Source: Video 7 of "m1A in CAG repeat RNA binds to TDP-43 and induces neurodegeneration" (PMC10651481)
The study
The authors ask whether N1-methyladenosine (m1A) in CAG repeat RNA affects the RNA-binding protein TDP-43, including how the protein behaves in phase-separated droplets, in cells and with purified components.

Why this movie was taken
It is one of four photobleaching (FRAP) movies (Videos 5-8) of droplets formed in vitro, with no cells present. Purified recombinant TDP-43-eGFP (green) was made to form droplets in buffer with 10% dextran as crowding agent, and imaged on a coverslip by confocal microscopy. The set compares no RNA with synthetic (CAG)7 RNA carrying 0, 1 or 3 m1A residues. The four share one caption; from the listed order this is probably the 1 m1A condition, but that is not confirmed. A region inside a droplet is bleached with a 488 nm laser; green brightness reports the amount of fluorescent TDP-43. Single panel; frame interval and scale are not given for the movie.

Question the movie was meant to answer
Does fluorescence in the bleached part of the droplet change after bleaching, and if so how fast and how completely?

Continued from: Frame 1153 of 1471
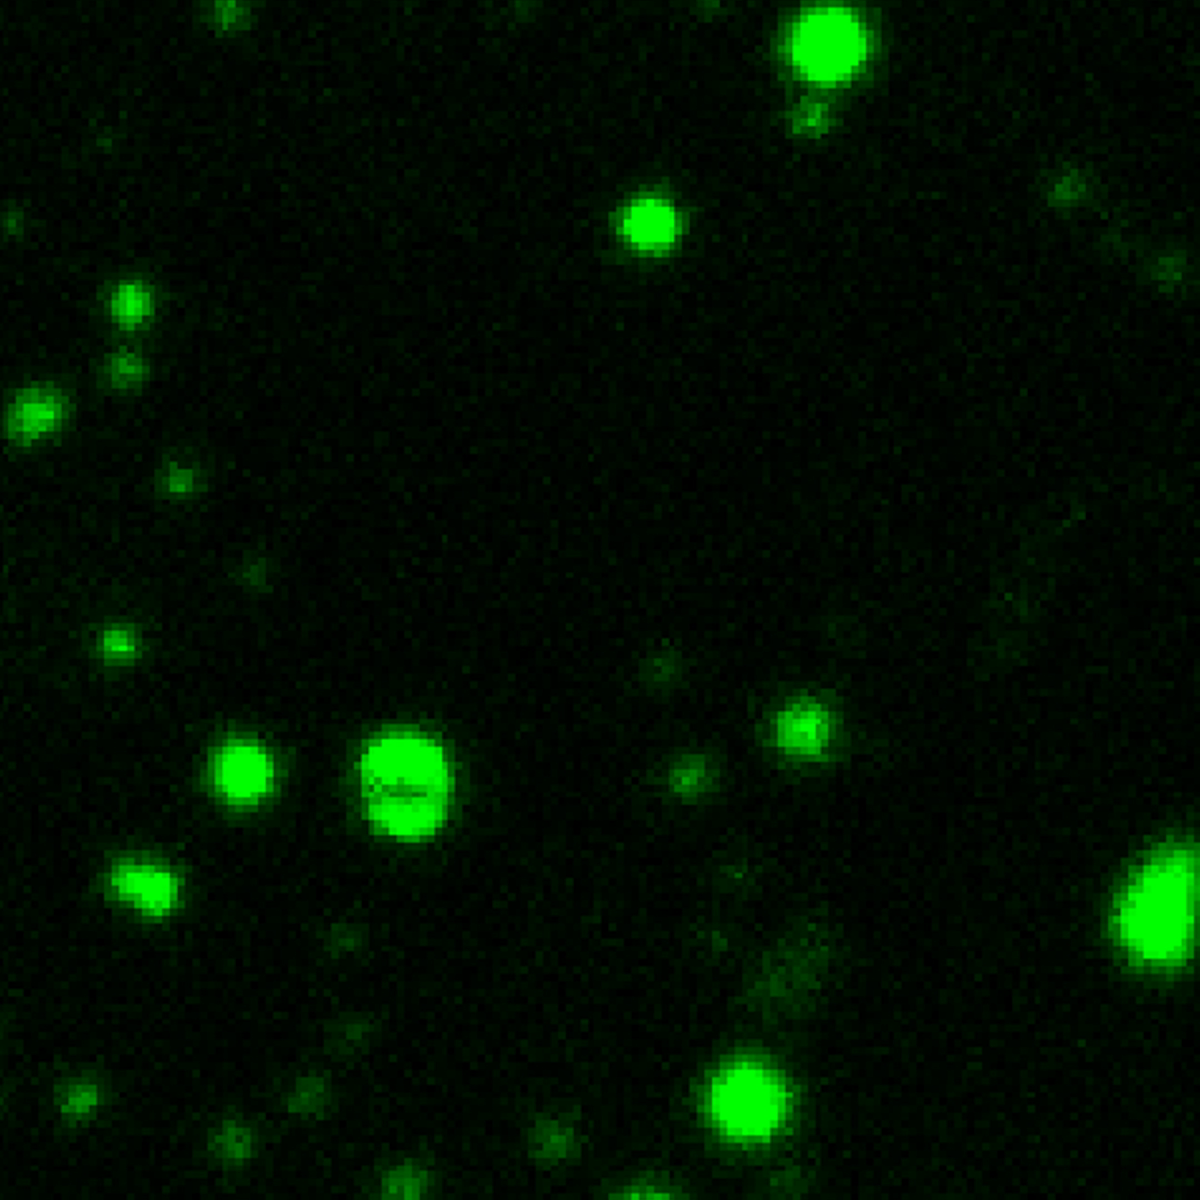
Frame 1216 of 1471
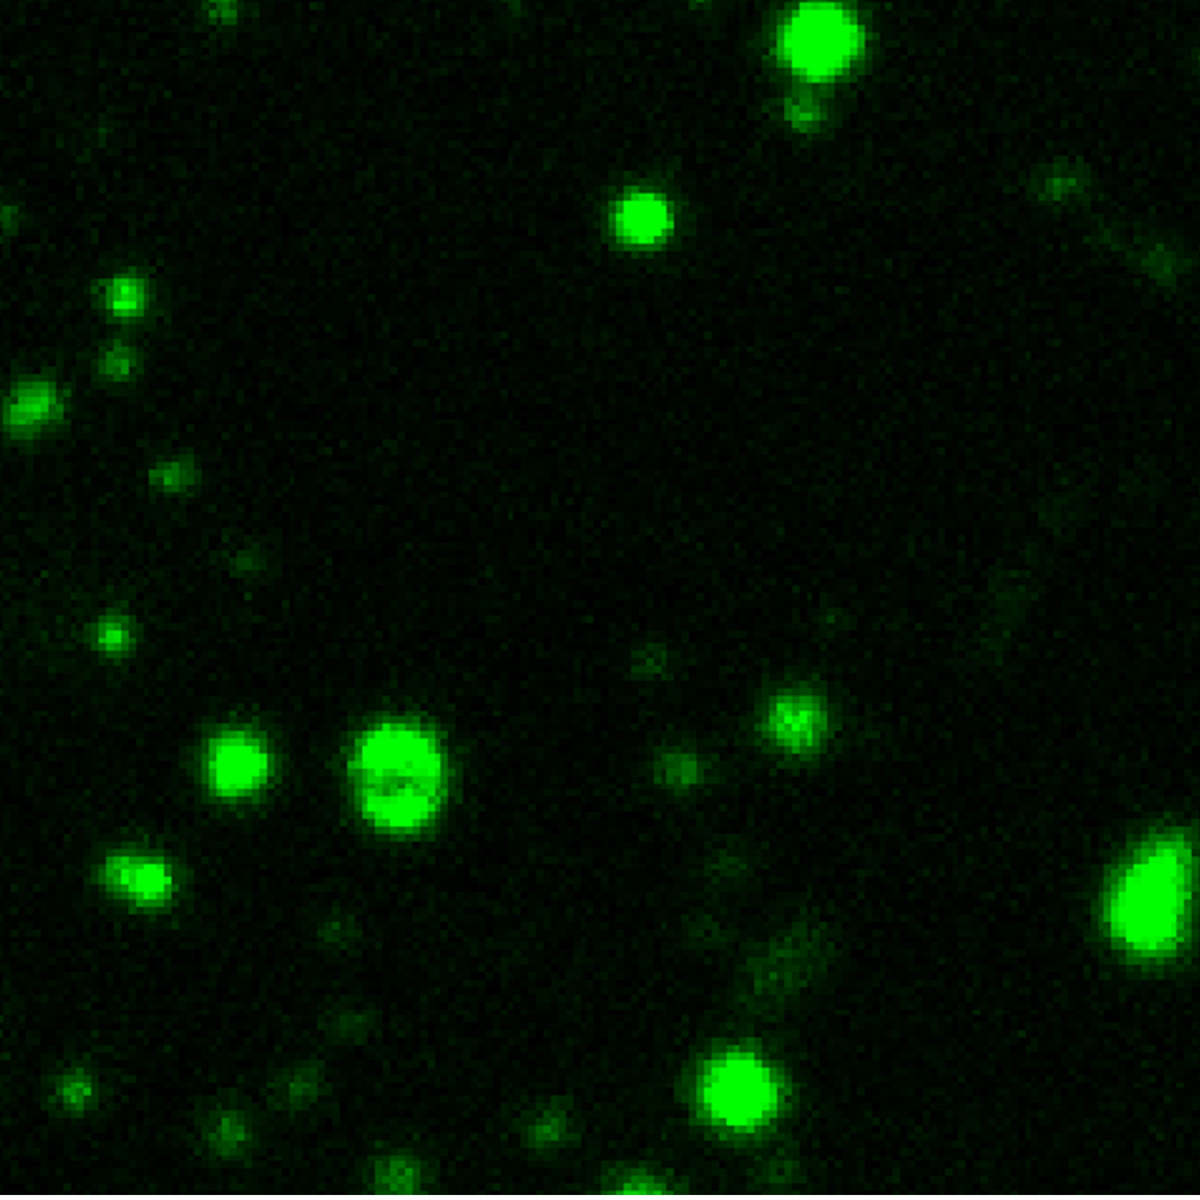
TDP-43 in the target droplet shows no clear further net mixing by about 83% of the movie. The thin dark line seen at frame 1153 is now a broader, patchy zone of mostly intermediate signal, so its extreme narrowness was probably partly focus and display saturation rather than near-complete replacement.

The longer trend still holds: the zone is much shallower than the original band, at about two thirds of the larger cap's displayed level, and the darkest remnant sits centrally. Unbleached protein entering from the caps and outer layer would reach the centre last. The end of the band that has been brighter from the start still is. The mottling itself is weak evidence for immobile clusters, because a dimmer unbleached droplet looks similarly grainy.

The round unbleached neighbour holds its signal, so general bleaching does not explain the incomplete recovery. The elongated neighbour again shows two lobes, still consistent with slow relaxation or adhesion.

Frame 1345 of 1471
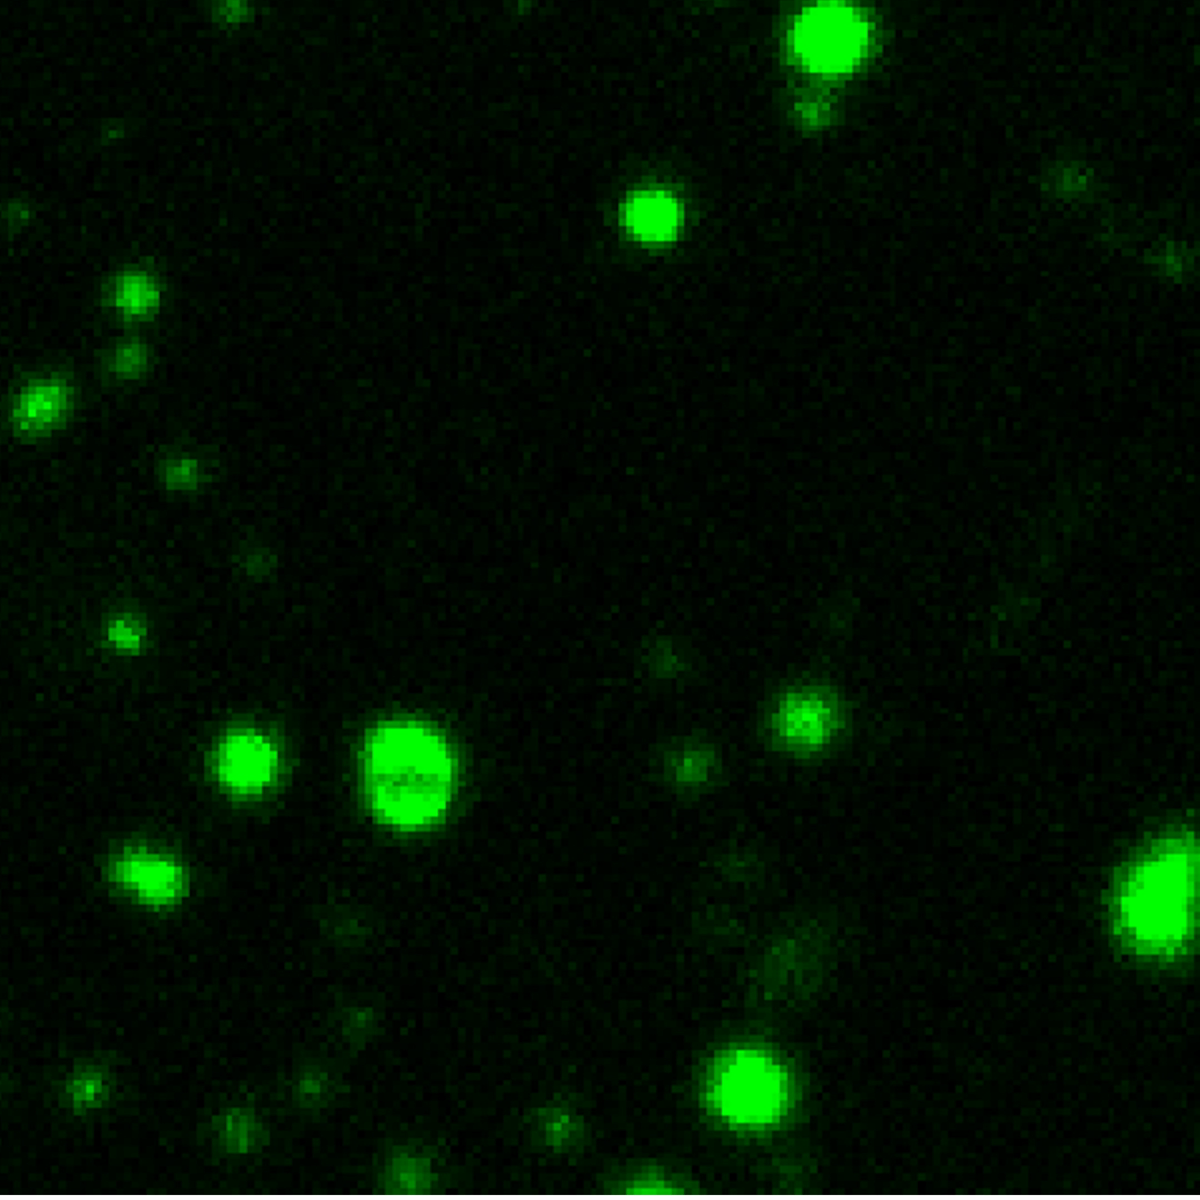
TDP-43 in the target droplet looks further mixed by about 91% of the movie. The broad, patchy zone of frame 1216 has contracted to a thin, shallow dark strip, as intermediate signal at its margins rose to match the caps, and its core has risen to about three quarters of the larger cap's displayed level. The contraction is new: the recorded image just before it, shown from about frame 1282, still had a zone about as wide and deep as at frame 1216. It therefore rests on one image so far, and the brief thinning at frame 1153 did not last. Unbleached protein entering from both caps as bleached protein leaves would produce it, although display saturation exaggerates how complete the filling looks.

The unbleached neighbours change little, so focus alone is unlikely to explain the gain. The remaining strip, still crossing most of the droplet's width, shows that replacement is incomplete: some TDP-43 is exchanging very slowly or is held in long-lived contacts. The elongated neighbour looks smoother but has not rounded up, and similar smoothing has reversed before.

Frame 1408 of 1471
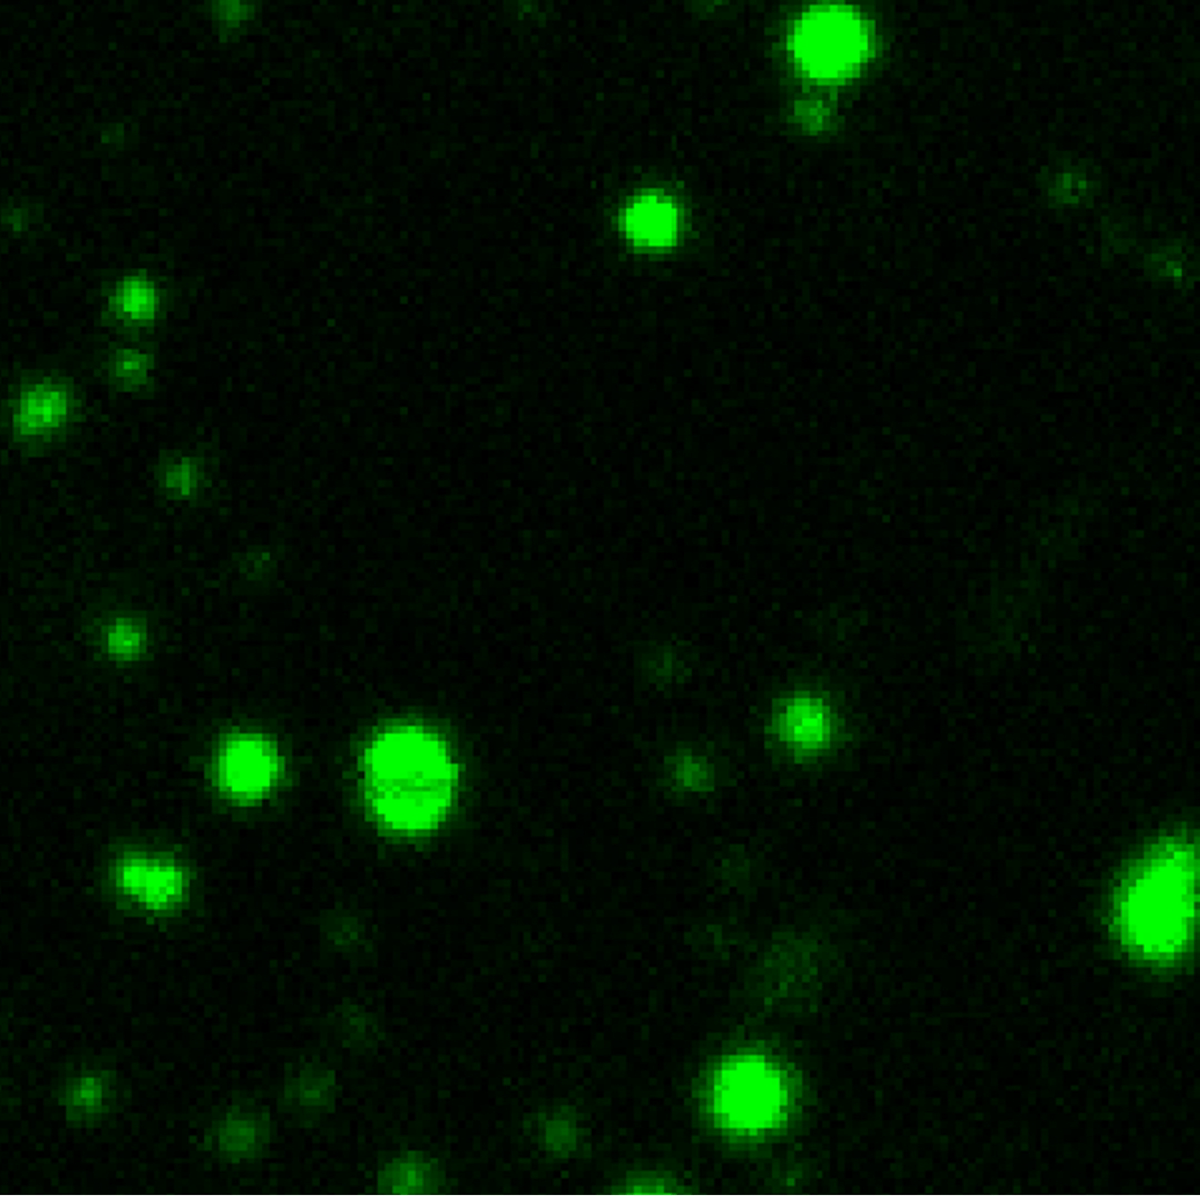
TDP-43 in the target droplet looks slightly more mixed by about 96% of the movie. The strip that remained at frame 1345 is shallower, with its darkest specks replaced by intermediate signal close to that of the caps. The contraction described there has therefore persisted, and continued replacement of bleached by unbleached protein is the simplest reading. The round unbleached neighbour looks marginally fuller, so focus may account for part of this small step, and display saturation still makes the filling look more complete than it may be.

A faint line still crosses the middle of the droplet, so exchange has not erased the bleach pattern. Because the line has kept fading, much of the protein I considered possibly immobile earlier now seems to be slowly exchanging, though a small tightly held fraction cannot be excluded. The elongated neighbour shows two lobes again, so its smoother outline at frame 1345 was not fusion.

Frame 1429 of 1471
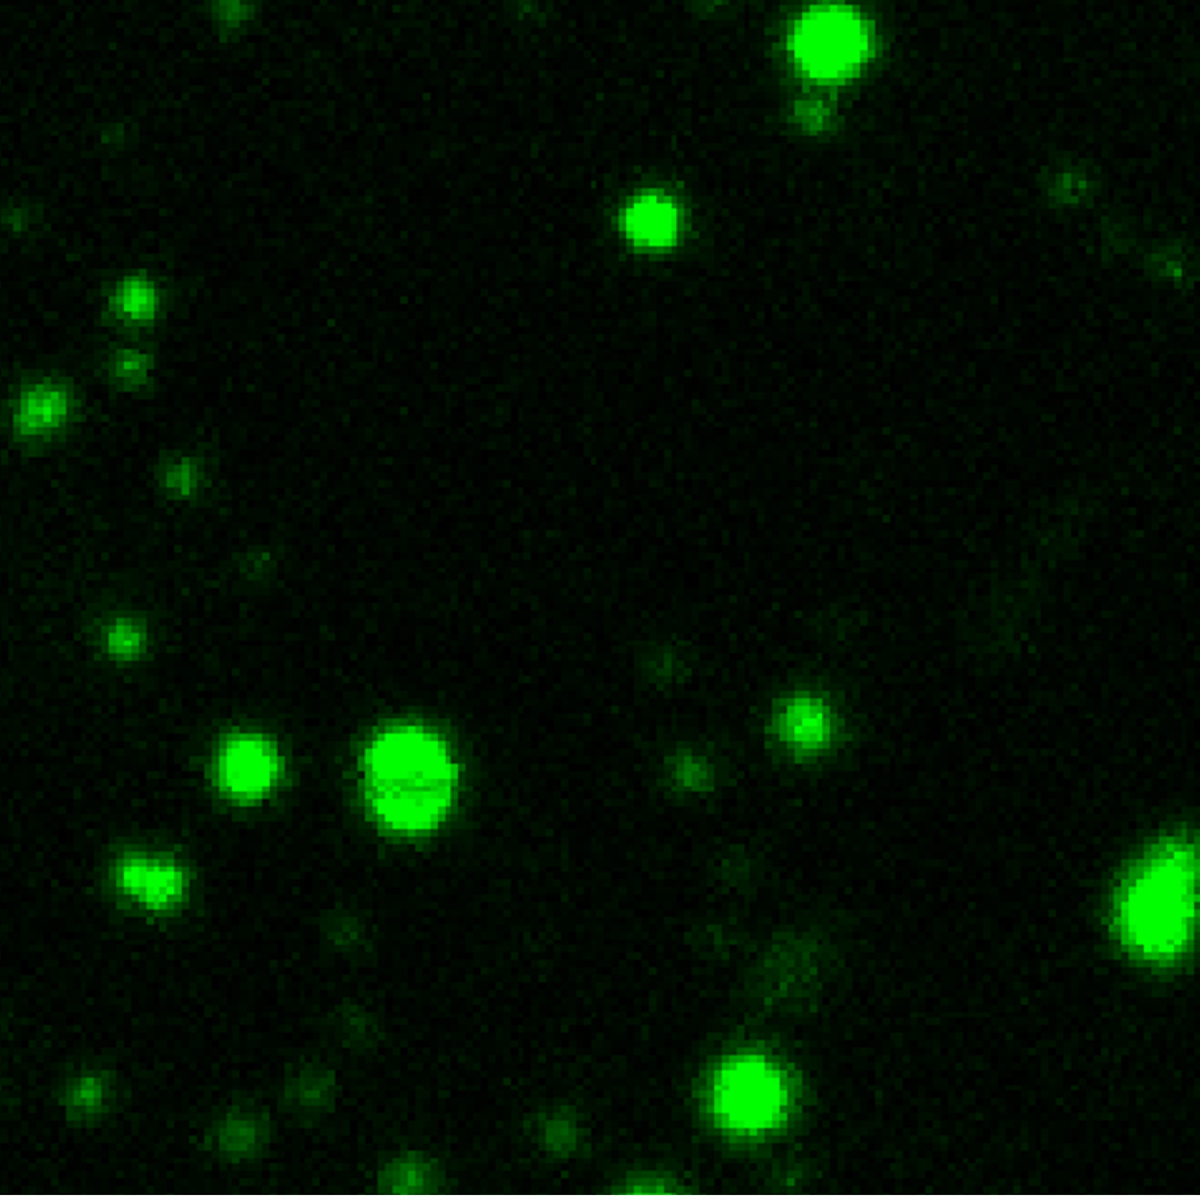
TDP-43 in the target droplet shows no visible further mixing by about 97% of the movie. The faint, shallow line between the caps keeps the same depth and speckle, and the elongated neighbour keeps its two lobes.

This stillness should not be read as a recovery plateau, because these frames repeat the image first shown at about frame 1408. The whole file is built this way: 23 separate recorded images, each held for about 64 frames, so it samples recovery at 23 time points and this stretch adds none.

The last informative state is therefore the one at frame 1408. The band's core had risen from under a fifth to at most about 85% of the larger cap's displayed brightness, and it was still rising between the last separate images. A remnant of the bleach pattern was left. Whether it would have kept filling or included some tightly held TDP-43 remains open.

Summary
Purified TDP-43-eGFP, crowded by dextran, forms dense droplets, probably held together by many weak contacts. Bleaching marked a band of molecules in one droplet. At frame 1 the band was dark between two caps, the smaller one dimmer. Both edges then crept inward by similar amounts while the core brightened steadily, from under a fifth of the larger cap's displayed level to about 40% by frame 385 (26%), half by 640 (44%) and 60% by 898 (61%). It paused near two thirds from about frame 1024 to 1282, then rose to about 85% by frame 1408 (96%), when a faint line remained. One end of the band stayed brighter throughout. The file holds 23 separate images, each repeated for about 64 frames; the last begins at frame 1408. Bright unbleached droplets changed by less than 10%, and the elongated neighbour never rounded up. This fits gradual exchange in a viscous or partly gelled phase, with adhesion possibly also holding droplet shapes.

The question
Fluorescence clearly returns to the bleached part: compare the dark band at frame 1 with frames 640, 898 and 1408. The target's whole signal rose by about 80% while bright references rose by at most 8%, so focus or general brightness cannot explain it. Recovery is gradual and substantial but visibly incomplete, and the core was still rising at the last image, so no plateau is established. Without a frame interval I can give no half-time or diffusion rate, and because the caps are clipped the percentages are upper limits. In Video 8, by contrast, the bleached hole barely fills over the same number of images, so strong recovery is not an automatic result of this imaging; whether the intervals match is unknown. One droplet, in a condition that is only probably 1 m1A, cannot show what the methylation does.

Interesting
1. The caps do not draw down while the band fills, and the whole droplet brightens. In many liquid condensates the unbleached part dips as molecules mix internally (PMC9758202). Fluorescent protein may therefore enter from the dilute phase or from droplet layers above and below, with some eGFP possibly relighting from a dark state (PMC4169462). Net gain is fairly certain, since the small cap, not clipped at first, also brightened, and in Video 5 a largely unclipped, unbleached half brightened too. Its source is not known. Whole-droplet bleaching with unsaturated z-stacks would separate these sources.

2. The elongated neighbour stays unrounded while the target's protein exchanges. Its length-to-width ratio stays near 1.3-1.5 without trend. Molecules may therefore move while droplet shape stays arrested by high viscosity, partial gelling or coverslip adhesion; full-length TDP-43 assemblies often fail to fuse in other studies (PMC12930980), although two droplets do merge and round up in Video 3. The cause is uncertain. Fusion assays with optical traps and passivated coverslips could test it.

3. One end of the band is brighter in every image and fluorescence links the caps there. The bleach may have been weaker at that end, or unbleached protein may enter faster there. Low confidence, because the file has no image from before the bleach. A centred bleach spot with a pre-bleach image would tell these apart.

